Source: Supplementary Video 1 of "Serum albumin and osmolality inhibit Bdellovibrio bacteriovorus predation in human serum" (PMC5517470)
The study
The authors expose B. bacteriovorus strain HD100, which attacks other Gram-negative bacteria, to human serum and to single features of serum (complement, osmolality, albumin), and test its survival and its predation on E. coli, Salmonella enterica and Klebsiella pneumoniae.

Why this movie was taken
It is one of two videos used to compare the swimming of HD100 cells treated with 50 mg/ml human serum albumin (HSA) with that of untreated control cells. The file does not say which of the two conditions this one is. It is a single greyscale view with no fluorescent marker; the microscope mode is not given. No prey is mentioned for this test. Scale bar 20 µm, so the field is about 80 µm wide. There is no printed clock and the frame interval is not stated; each distinct image seems to be repeated about three times in the file.

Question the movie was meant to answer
How do the predator cells move, and how fast, with or without prior exposure to HSA?

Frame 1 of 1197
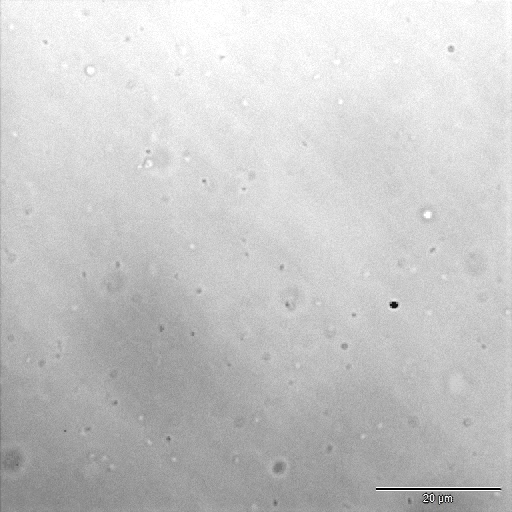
The system is a suspension of *Bdellovibrio bacteriovorus* in its free-swimming attack phase, the stage that hunts other Gram-negative bacteria but does not itself divide. From other work, these cells are small curved rods, about 0.3 µm wide and a micrometre long, each driven by one sheathed flagellum at a pole. An ion-powered motor spins the flagellum, and healthy cells can cover tens of micrometres per second, sometimes over 100. Such speed costs energy, and without prey the cells live on their reserves, but it raises the chance of colliding with a victim.

The experiment asks whether albumin changes this swimming. Albumin might coat the cell surface or flagellum, adding drag, or leave the motor unaffected; which condition this is remains unknown.

At the start, the predators appear dispersed as single cells through the fluid: many specks of roughly a micrometre or less fit attack-phase cells, some dark and others bright, probably because they lie at different depths. They form no large aggregates, though a few sit close together. Larger, blurred bodies may be out-of-focus cells or debris. A single frame cannot separate swimmers from stuck, drifting or dead cells; displacement in later frames must do that.

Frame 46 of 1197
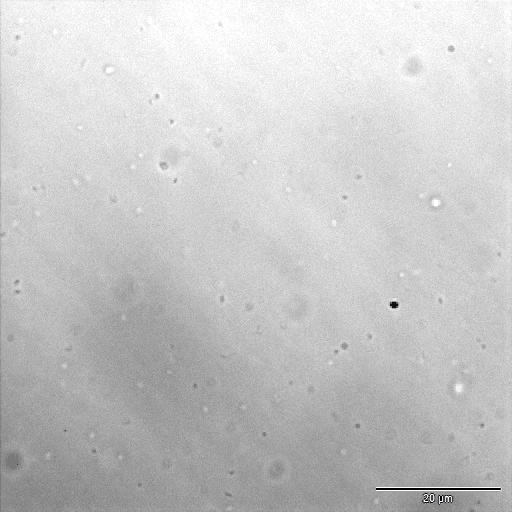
The predators are swimming, so their flagellar motors are running. Between successive distinct images, in-focus cells can be followed on nearly straight runs of about 1.6 µm per image, more than their own length, for several images until they leave the thin focal layer. The runs point in all directions. Larger, rounder bodies act as a passive reference: two bright ones shift only about 2–3 µm over the whole interval, and another barely moves. Neither bulk flow nor Brownian motion would carry small cells so far in straight lines, so self-propulsion is the best explanation. A speed per second still needs the image interval.

A larger body near the upper edge sharpens and then blurs, so it too changes depth, but slowly.

Not everything small swims. Near the centre a thin, faint, curved rod about 2 µm long turns almost in place, probably a non-motile cell or debris. A few specks never move and sit at the same places in the companion movie, so they are dirt in the optics, not stuck cells. The albumin condition remains undetermined.

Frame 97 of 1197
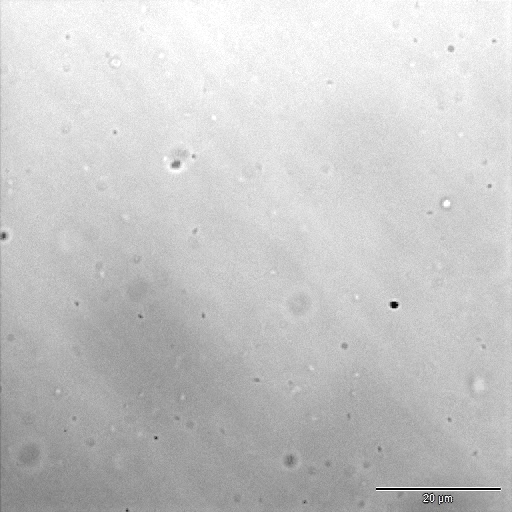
The predators keep swimming, with no sign of a lasting stop: at about 1.6 µm per distinct image, small cells are replaced by others in new places between sampled moments. The fluid itself is also creeping. Most of the larger suspended bodies, at different depths, have shifted about 1.5–3 µm in roughly the same direction, and another is carried in at the left edge. Shared direction points to slow bulk flow more than independent Brownian motion, so it should be subtracted from any swimming speed. At under 0.1 µm per image it is far too slow to explain the turnover of small cells. Bodies in the companion movie show almost no net drift, so the flow belongs to this preparation.

A dark body and its paler neighbour overlap and change relative position and focus. They may be a loosely joined clump or two separate bodies at different depths. Small cells come close to them but do not accumulate, so nothing here shows attachment or attack.

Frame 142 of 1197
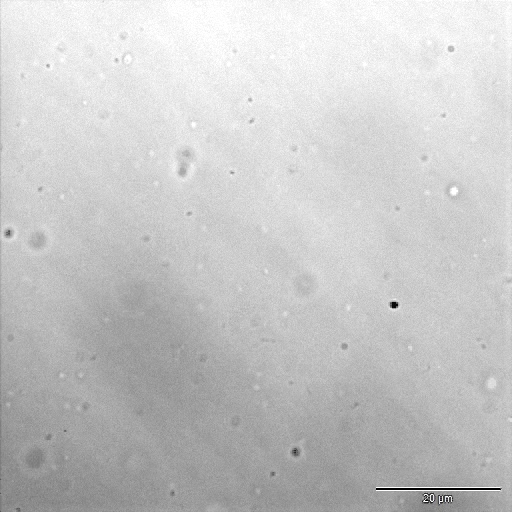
The predators are still swimming freely: small cells keep appearing in new places around the nearly stationary larger bodies. A few lie flat enough in focus to show as rods a little over 1 µm long, which supports their identification as attack-phase *Bdellovibrio*.

One larger body near the left side travels through the focal layer, turning from blurred bright to sharp bright, then sharp dark and blurred dark. This supports the earlier guess that bright and dark cells differ in depth, so brightness should not be read as health or albumin binding.

The same body moves 4–5 µm leftward, mostly in the second half, while most other bodies drift 1–3 µm rightward. The motion is too steady and too large for Brownian wandering. Flow in another layer could carry it, or a swimmer could push it. In one image a cell-sized speck sits on its trailing side. A predator sticks to prey by the pole opposite its flagellum (PMC6985089), so an attached cell would push from behind, but one image cannot establish that.

The overlapping pair changes its arrangement again, with no cells gathering on it.

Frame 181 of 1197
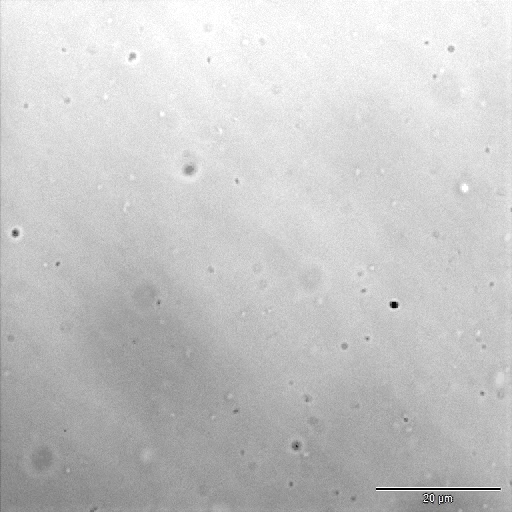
The predators go on swimming at an undiminished pace: runs of about 1.5–1.6 µm per image continue, while larger bodies shift only about 1–2 µm over the whole interval. Steady running means the motors are still being powered. From other work, attack-phase cells without prey draw this energy from their own reserves.

The body that was moving left goes on a little further, blurs and leaves the focal layer. Its dark neighbour at the left edge goes the opposite way, about 1 µm rightward early on, then jiggles to and fro, as expected for Brownian motion. Particles at separate depths could move oppositely in sheared flow. The leftward body, however, kept its direction while itself changing depth, which suits a push at least as well; no attached cell can be seen once it is blurred.

In the overlapping pair, one partner fades as the other darkens, as the two overlap more closely and change focus. A small cell passes beside it but is gone at the next sampled moment, so there is no lasting attachment here.

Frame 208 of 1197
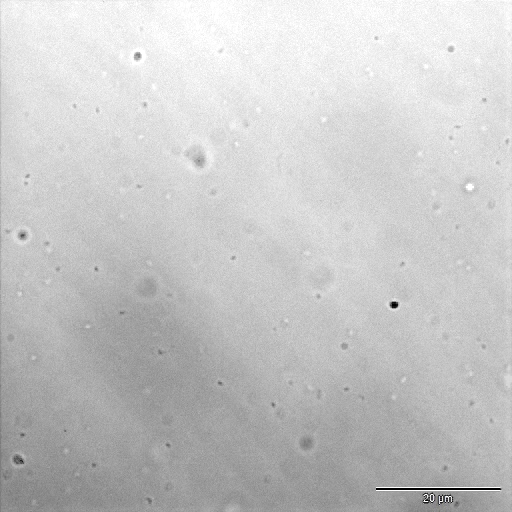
The predators are still in free-swimming attack phase, with no sign that their motors are failing: cells keep running about 1.5 µm per image, while the larger bodies creep. Most of those bodies again drift about 1–2 µm in the shared rightward direction.

A body near the lower-left corner does something different. It travels about 4 µm leftward, against the flow, at a steady 0.4 µm per image, coming into sharp focus as it goes. Brownian wandering over this time would be only about 1 µm, so the body is probably driven. In the last images, when it is sharpest, a small cell-sized nub appears on its trailing side. That is where an attached, swimming predator would sit if it were pushing a load much larger than itself, and the motion is about a quarter of free-swimming speed. A body of irregular shape, or a local current, could look similar.

The overlapping pair shifts about 2–3 µm, mostly late, and changes outline. Small cells pass close to it but none visibly remains.

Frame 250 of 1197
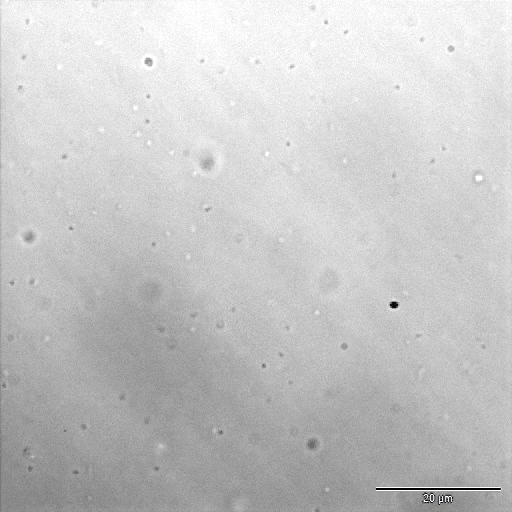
The predators continue to swim and stay dispersed, remaining single specks with no growing clusters. If this is the albumin-treated sample, the protein has neither stopped the motors nor visibly glued cells together here; if it is the control, this is the baseline behaviour.

The lower-left body now reverses. At first it moves about 1 µm further left, with a short, thin projection of cell size on its trailing side in several successive images. The projection then separates or leaves focus, and from that point the body drifts 2–2.5 µm back rightward with the flow, becoming faint. This order fits a predator that held on, pushed the body upstream and let go. It is the most attachment-like event so far, but only probable, because the body itself is two-lobed and the nub may lie at another depth.

Other larger bodies drift 1–2 µm with a shared rightward component, though one bright body near the right side also moves across that drift. The overlapping pair looks two-lobed early, then compact and blurred as the two overlap. Small cells pass nearby, but none stays.

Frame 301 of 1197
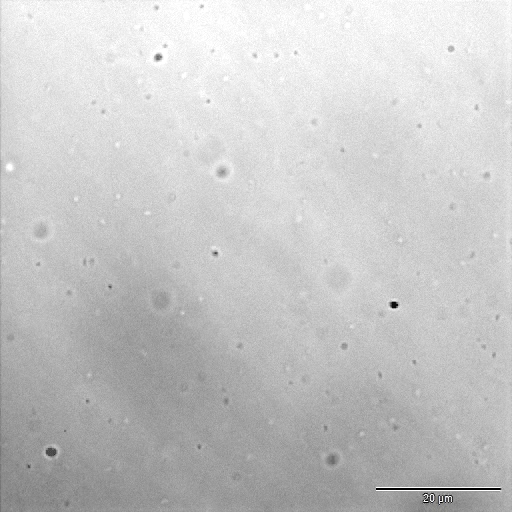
The predators are still swimming vigorously: cells run about 1.65 µm per image, no slower than at the start, while the larger bodies creep. There is no build-up of motionless small cells, which would be expected if many were exhausting their reserves or sticking to glass.

The overlapping pair comes apart. Its dark member shifts about 2–3 µm along the drift while its paler partner lags and fades, leaving their centres nearly 4 µm apart. They are probably separate bodies at different depths that overlapped, although a loose clump coming apart would look similar. Small cells pass by, but nothing shows that they caused the separation.

Other large bodies share a rightward drift of mostly 1–4 µm, and a bright one enters at the left edge. The lower-left body that had gone upstream now rides about 3.5 µm rightward like the rest and comes into sharp focus. It therefore behaves passively once no nub is seen on it, which supports a temporary push rather than a standing current in that corner.

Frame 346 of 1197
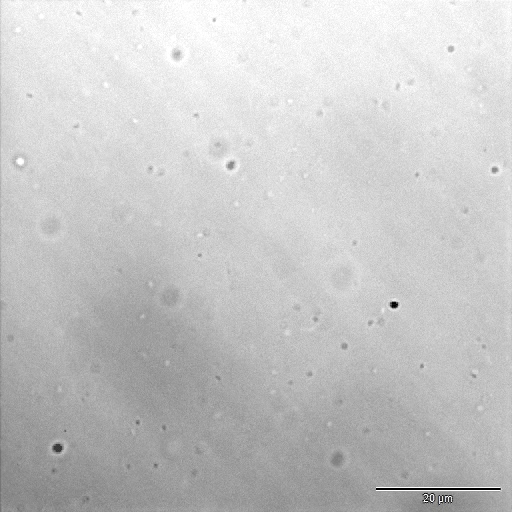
The predators remain free-swimming, with motors evidently still powered: small dispersed cells take up new positions at every sampled moment, and cells in focus keep making straight runs of about 1.6 µm per image. Some pass close to larger bodies, but none is seen to stay.

The two bodies that had separated now drift the same way by about 1–2 µm and stay roughly 3.5–4 µm apart. Their separation has therefore stopped growing; shared flow explains this without a link between them. Other large bodies drift about 1–3 µm rightward and slightly upward.

One body near the right edge turns from blurred dark to bright and then sharp dark with little sideways movement, again tying contrast to depth. A small body near the centre drifts about 2 µm, blurs and disappears over the first third of the interval. It behaves like a passive particle or non-motile cell leaving focus, far slower than the swimmers.

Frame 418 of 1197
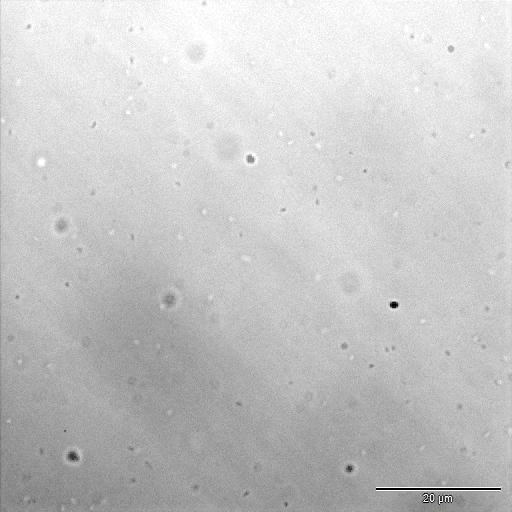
The predators keep swimming, and their encounters with larger bodies stay brief. Small cells have again changed position at each sampled moment, with runs of about 1.5 µm per image. Partway through, one lies against a blurred larger body left of centre but is absent at the next sample, so nothing suggests prey-like attachment there; whether these bodies are cells at all is unknown.

That body moves about 1 µm rightward, slips back and sharpens, ending almost where it began. Brownian motion or swimmer-driven stirring could do this, but no push is visible.

Most other large bodies drift about 1.5–3.5 µm rightward. Those in the lower part also move downward while two higher ones rise slightly, so the rightward and slightly upward drift described earlier does not hold everywhere. The formerly overlapping pair ends just under 4 µm apart, its dark member travelling farther than its paler neighbour, which favours independent bodies at different depths.

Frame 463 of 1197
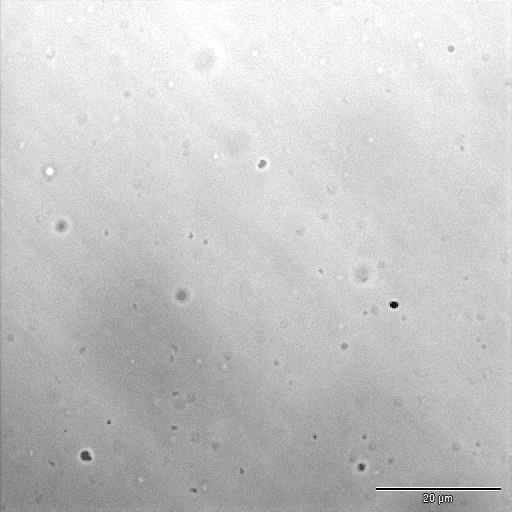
The predators are still swimming: nearly all small cells occupy new positions at each sampled moment, so their motors have not visibly failed. By the end several lie loosely around the dark body near the bottom edge, but they arrived too recently to count as attachment.

One small speck left of centre looks different. It can apparently be followed throughout, moving about 2–2.5 µm rightward and turning from bright to dark. Most larger bodies drift about 1.5–2 µm rightward too, so it is probably a non-motile cell or particle carried by the fluid, and a few such passengers may be hidden among the swimmers.

The left-side dark body edges under 1 µm rightward, then returns, as Brownian motion allows. Upper bodies mostly sink and lower ones stay level or rise, the reverse of last time, so that vertical pattern was not steady flow. The formerly overlapping pair is now over 5 µm apart, correcting my earlier suggestion that its separation had stopped growing and further supporting independent bodies.

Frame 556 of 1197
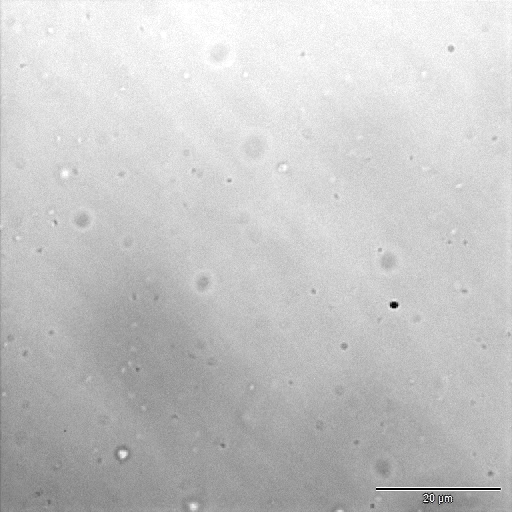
The predators keep swimming, as small cells again occupy different places at each sampled moment and no stationary population builds up. Followed from image to image, they run about 1.4–1.5 µm per image, close to their earlier pace. Those that lay around the dark body near the bottom edge were gone by the next sample, so they were passing too. Later a single cell appears beside a blurred body left of centre and has left by the end. Brief contacts without accumulation suit motile cells exploring at random, and give no sign that cells have become sticky.

The suspended bodies move mostly 2–4.5 µm rightward over an interval about twice as long as the last, so the drift has not clearly sped up. The lower-left one travels nearly 6 µm in fairly steady steps and turns from dark to bright, probably by changing depth; passive bodies may ride faster or slower fluid layers. The formerly overlapping pair stays about 5.5 µm apart, carried along similarly, while its darker member turns bright.

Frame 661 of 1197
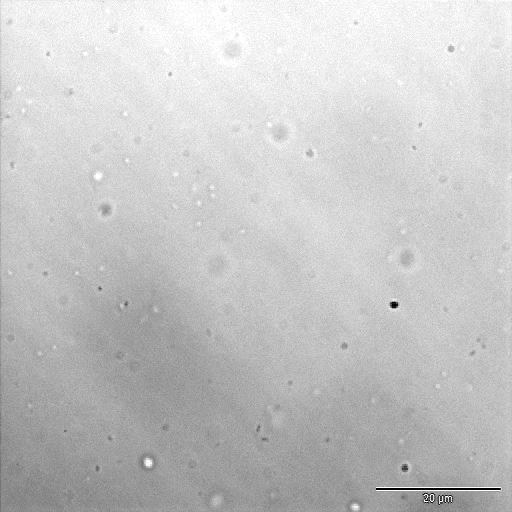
The predators are still dispersed and swimming, more than halfway through the recording, with no stationary population building up. Small cells take new positions at each sampled moment while the fixed specks stay put. Some cells come close together: two lie side by side above the centre just before the end, then can no longer be found there. At the end, two short rods lie about 2 µm apart below the centre, and several bright cells form a loose group in the upper left. These are probably chance crossings; attack-phase cells are not known to divide, and no grouping is seen to persist.

The larger bodies ride rightward by about 2–5.5 µm, roughly the earlier drift rate. One near the left edge blurs and then brightens again, the lower-right one sharpens, and another blurs, so they wander independently in depth rather than reflecting a focus shift. The formerly overlapping pair stays nearly 6 µm apart, with its bright member dark again, further evidence that contrast follows depth, not cell condition.

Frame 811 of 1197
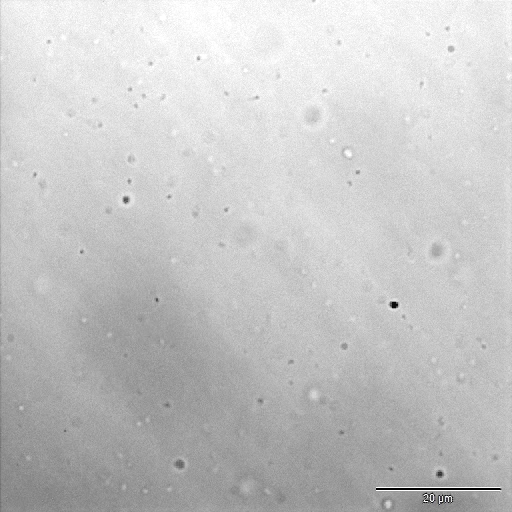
The predators are still swimming and scattered: the loose bright group in the upper left and the two short rods below the centre are gone, confirming passing encounters, and small cells again take new positions at each sampled moment. By the end about a dozen dark cells dot the upper left, probably a chance gathering near one focal depth.

One of these, toward the centre, is a comma-shaped cell nearly 2 µm long that can be followed over more than ten images. It lies flat, thicker end forward, and advances about 0.5 µm per image, a third of the usual run. Its outline persists, so it is a real slow swimmer and not a fast one smeared by the exposure. It may be a longer or damaged cell, or one with a weak flagellum; the movie does not say which.

Most suspended bodies ride about 5–6 µm rightward, matching the earlier rate, and many also rise while the lower-right one sinks slightly. A body left of centre advances only 3–4 µm, so drift still differs locally. The formerly overlapping pair did not stay near 6 µm: it widens to about 8 µm while its lower member turns bright. Two cells lie near that member at the end, but only just arrived.

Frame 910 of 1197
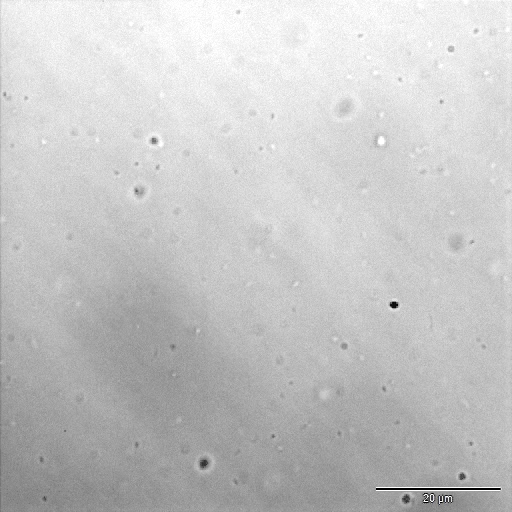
The predators keep swimming: the dozen dark cells in the upper left have scattered, and the two beside the lower member of the formerly overlapping pair are gone. Small cells again occupy new places at each sampled moment.

Not every cell-sized object takes part. At the end a faint curved streak over 2 µm long lies in the right half of the field. It has been there for about ten images, turning while hardly moving, and a compact dot held the same spot shortly before, probably the same thin object seen end-on. It is therefore no swimmer smeared during the exposure. A slender non-motile cell, a shed flagellum in its sheath or a thread of debris are all possible.

Most suspended bodies ride 2–5 µm rightward, a rate similar to before. One in the upper left goes from faint to bright, disappears, then returns sharply dark about 4–5 µm along, consistent with a passive body crossing focus. Its lower neighbour blurs. A dark dot overlies that neighbour at the end, too briefly to indicate attachment. The separated pair stays about 8 µm apart.

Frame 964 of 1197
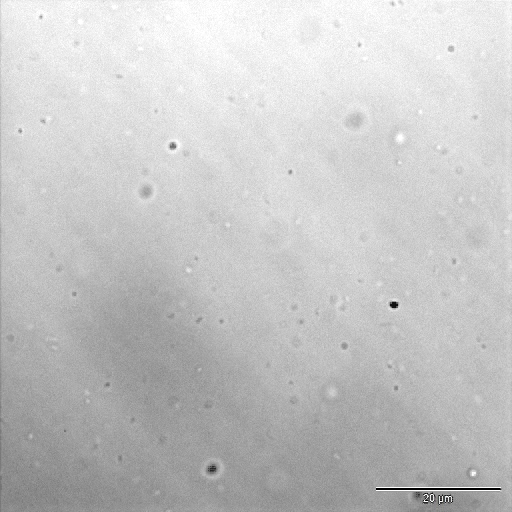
The predators keep swimming without any visible slowing, with runs still about 1.5 µm per image, and their contacts remain fleeting. The dark dot over the lower of the two upper-left bodies is gone by the next sample. A cell later appears beside the upper of the two, and a dark dot overlies a blurred body in the upper right; neither remains at the end. Such overlaps may only be cells passing at another depth.

The thin curved rod in the right half is still present: it turns and creeps about 3 µm along the drift over the interval, growing fainter. A second thin rod, about 11 µm from the first, comes into focus late and also stays in place while it turns. Two such objects are visible at once. Both tumble and drift without running, as non-motile rods or filaments would, in contrast to the swimmers crossing the same area.

Most suspended bodies ride about 1–3 µm rightward, near the earlier rate. The upper-left body covers about 3 µm but its lower neighbour only 1 µm, so drift still varies locally. The lower-right body turns from dark through faint to bright, probably by changing depth. The separated pair stays just under 8 µm apart but changes orientation, as unlinked bodies can.

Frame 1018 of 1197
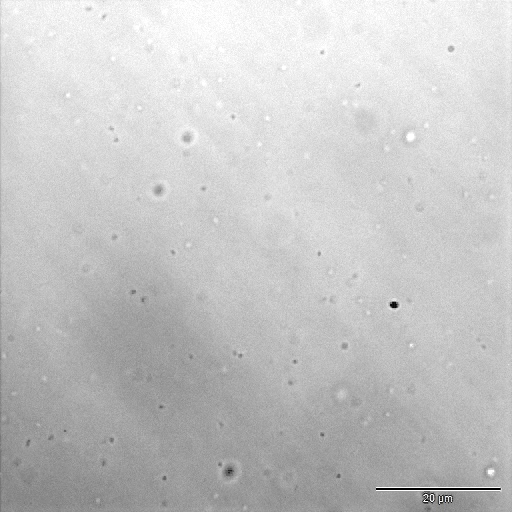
The predators keep swimming with no visible sign of fatigue: small cells occupy new places at each sampled moment, with runs still about 1.5 µm per image. A dark cell overlaps a blurred body in the upper right early on and is absent at the next sample, and different cells turn up near the dark body at the bottom. At the end several cells lie in twos 1–2 µm apart, probably chance crossings in a crowded suspension. The two thin rods stay near their places for several more images and then fade, so they probably left the focal layer slowly, as non-motile objects do.

The suspended bodies ride about 1.5–3 µm rightward, the same rate as before. The two upper-left bodies now advance at more similar rates, about 2–2.5 µm, so their earlier mismatch need not reflect a lasting local difference in flow; Brownian wandering or stirring by swimmers could produce it. The upper one blurs while the lower ends sharper, so they are moving independently in depth.

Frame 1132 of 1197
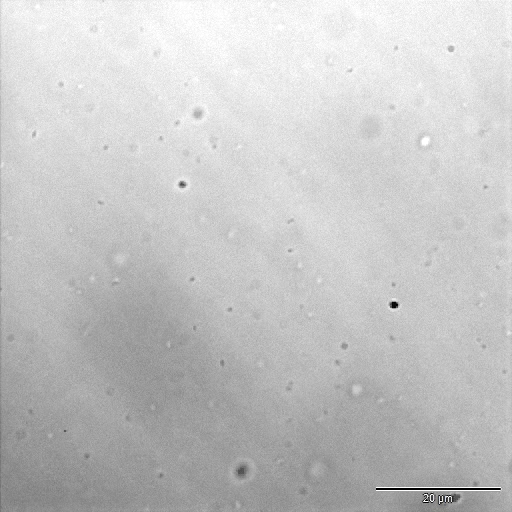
The predators keep swimming, their motors evidently still powered late in the recording: small cells again take up new positions at each sampled moment, and no stationary population builds up beside the fixed specks. The cells that ended the last interval in twos are no longer paired there at the next sample, confirming chance crossings. One cell soon lies against the lower of the two upper-left bodies but is absent at the next sample, another contact without attachment.

Those two bodies now move apart. The upper one climbs nearly 4 µm, mostly in the second half, while advancing under 2 µm; the lower one first sinks, then rises, and ends nearly 4 µm rightward and sharply focused. Brownian wandering or swimmer-driven stirring, at different depths, could add this to the shared drift. Most other bodies ride about 1–2.5 µm rightward, a faint one near the bottom nearly 5 µm, and the bright lower-right one leaves at the right edge.

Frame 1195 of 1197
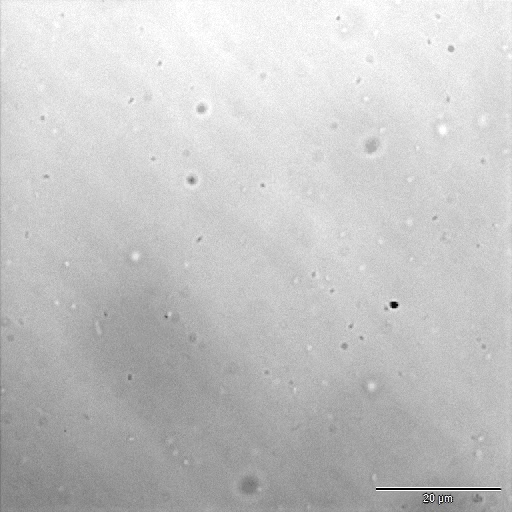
The predators are still swimming as the recording ends: cells in focus run about 1.6 µm per image, the same as at the start, and in all directions, so no general motor failure or slowing is visible. A cell near a blurred upper-right body leaves, another passing encounter.

A rod over 2 µm long at left is different. It can be followed for more than a dozen images, turning between end-on and flat while staying within about 1 µm of one place. It is probably a non-motile cell or debris tumbling by Brownian motion, one of a few among many swimmers.

Three bright suspended bodies ride about 2.5 µm rightward. The upper of the two upper-left bodies does not continue its climb; it slips back about 1 µm, then recovers, favouring irregular wandering over a steady local current. The upper-right body sinks about 3 µm, mostly early, and sharpens.

The movie shows sustained motility without progressive clumping. Its albumin condition cannot be determined from this view alone.

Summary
Attack-phase *Bdellovibrio* are small predatory rods, known from other work to swim with one sheathed polar flagellum spun by an ion-driven motor (PMC2791853). Without prey they live on reserves, and fast swimming raises their chance of meeting a victim. In this movie, cells followed between successive distinct images make nearly straight runs of about 1.5 µm per image, in all directions, until they leave focus. The run length stays between 1.4 and 1.7 µm from frame 1 to 1197, so the motors keep working undiminished, and neither cell number in focus nor crowding changes steadily.

Larger suspended bodies provide a passive comparison. They creep mainly rightward, about 1.7 µm per 50 frames (0.08 µm per image), roughly a twentieth of the swimming pace, with Brownian wandering on top. Bodies followed through focus show that brightness depends on depth, not cell condition. Nearly all encounters between small cells and these bodies last one or two images. One probable exception is the lower-left body, which moved upstream between frames 183 and 213 with a cell-sized nub on its trailing side, then drifted back once the nub was gone. The apparent two-part clump moved apart after about frame 250 and was probably two bodies at different depths. The specks that never move are dirt in the optics, not stuck cells.

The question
The movie answers the question largely for how the cells move, and only partly for how fast. They swim as dispersed individuals in smooth, gently curving runs, with a median of about 1.55 µm per image and a fast end near 2.1. The image interval is not stated. The Brownian wander of the larger bodies suggests very roughly 0.05–0.1 s per image, hence perhaps 15–30 µm per second, but this rests on guessed body sizes. In the companion movie the median is about 1.75 µm per image. If both were recorded at the same interval, cells here swim about 10–15% slower, while remaining just as straight and steady. Nothing in either file says which was treated with albumin, so this cannot be called an albumin effect. The movies also differ in focal depth and in drift, and each is a single recording. Whichever is treated, albumin did not abolish motility or cause visible clumping.

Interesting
1. The body driven upstream (frames 183–213) and another that moved left between frames 101 and 155 may have been pushed by attached predators. A predator holds prey by the pole opposite its flagellum (PMC6985089), so it would push from behind. This would mean the bodies are prey remnants or something else predators can hold. Confidence is moderate that the first was driven, low that an attached cell did it. Faster imaging with a membrane stain on the predators, and the same test with non-flagellated mutants, would decide.

2. A non-motile minority is visible: thin rods about 2 µm long turn almost in place (near frames 1–57, 891–975 and 1161–1195), and a comma-shaped cell swims at a third of the usual pace (frames 781–815). Confidence is high that the thin rods do not swim, low about whether they are cells, shed flagella or debris. A viability stain and a labelled flagellar sheath could separate these.

3. Some suspended bodies reverse or wander, as the upper-left pair does between frames 1018 and 1195. Most of this wander grows with time as Brownian motion would, but swimmers may add stirring; confidence is low. Tracer beads in a sealed chamber could be tracked with motile cells, non-motile mutants and no cells.

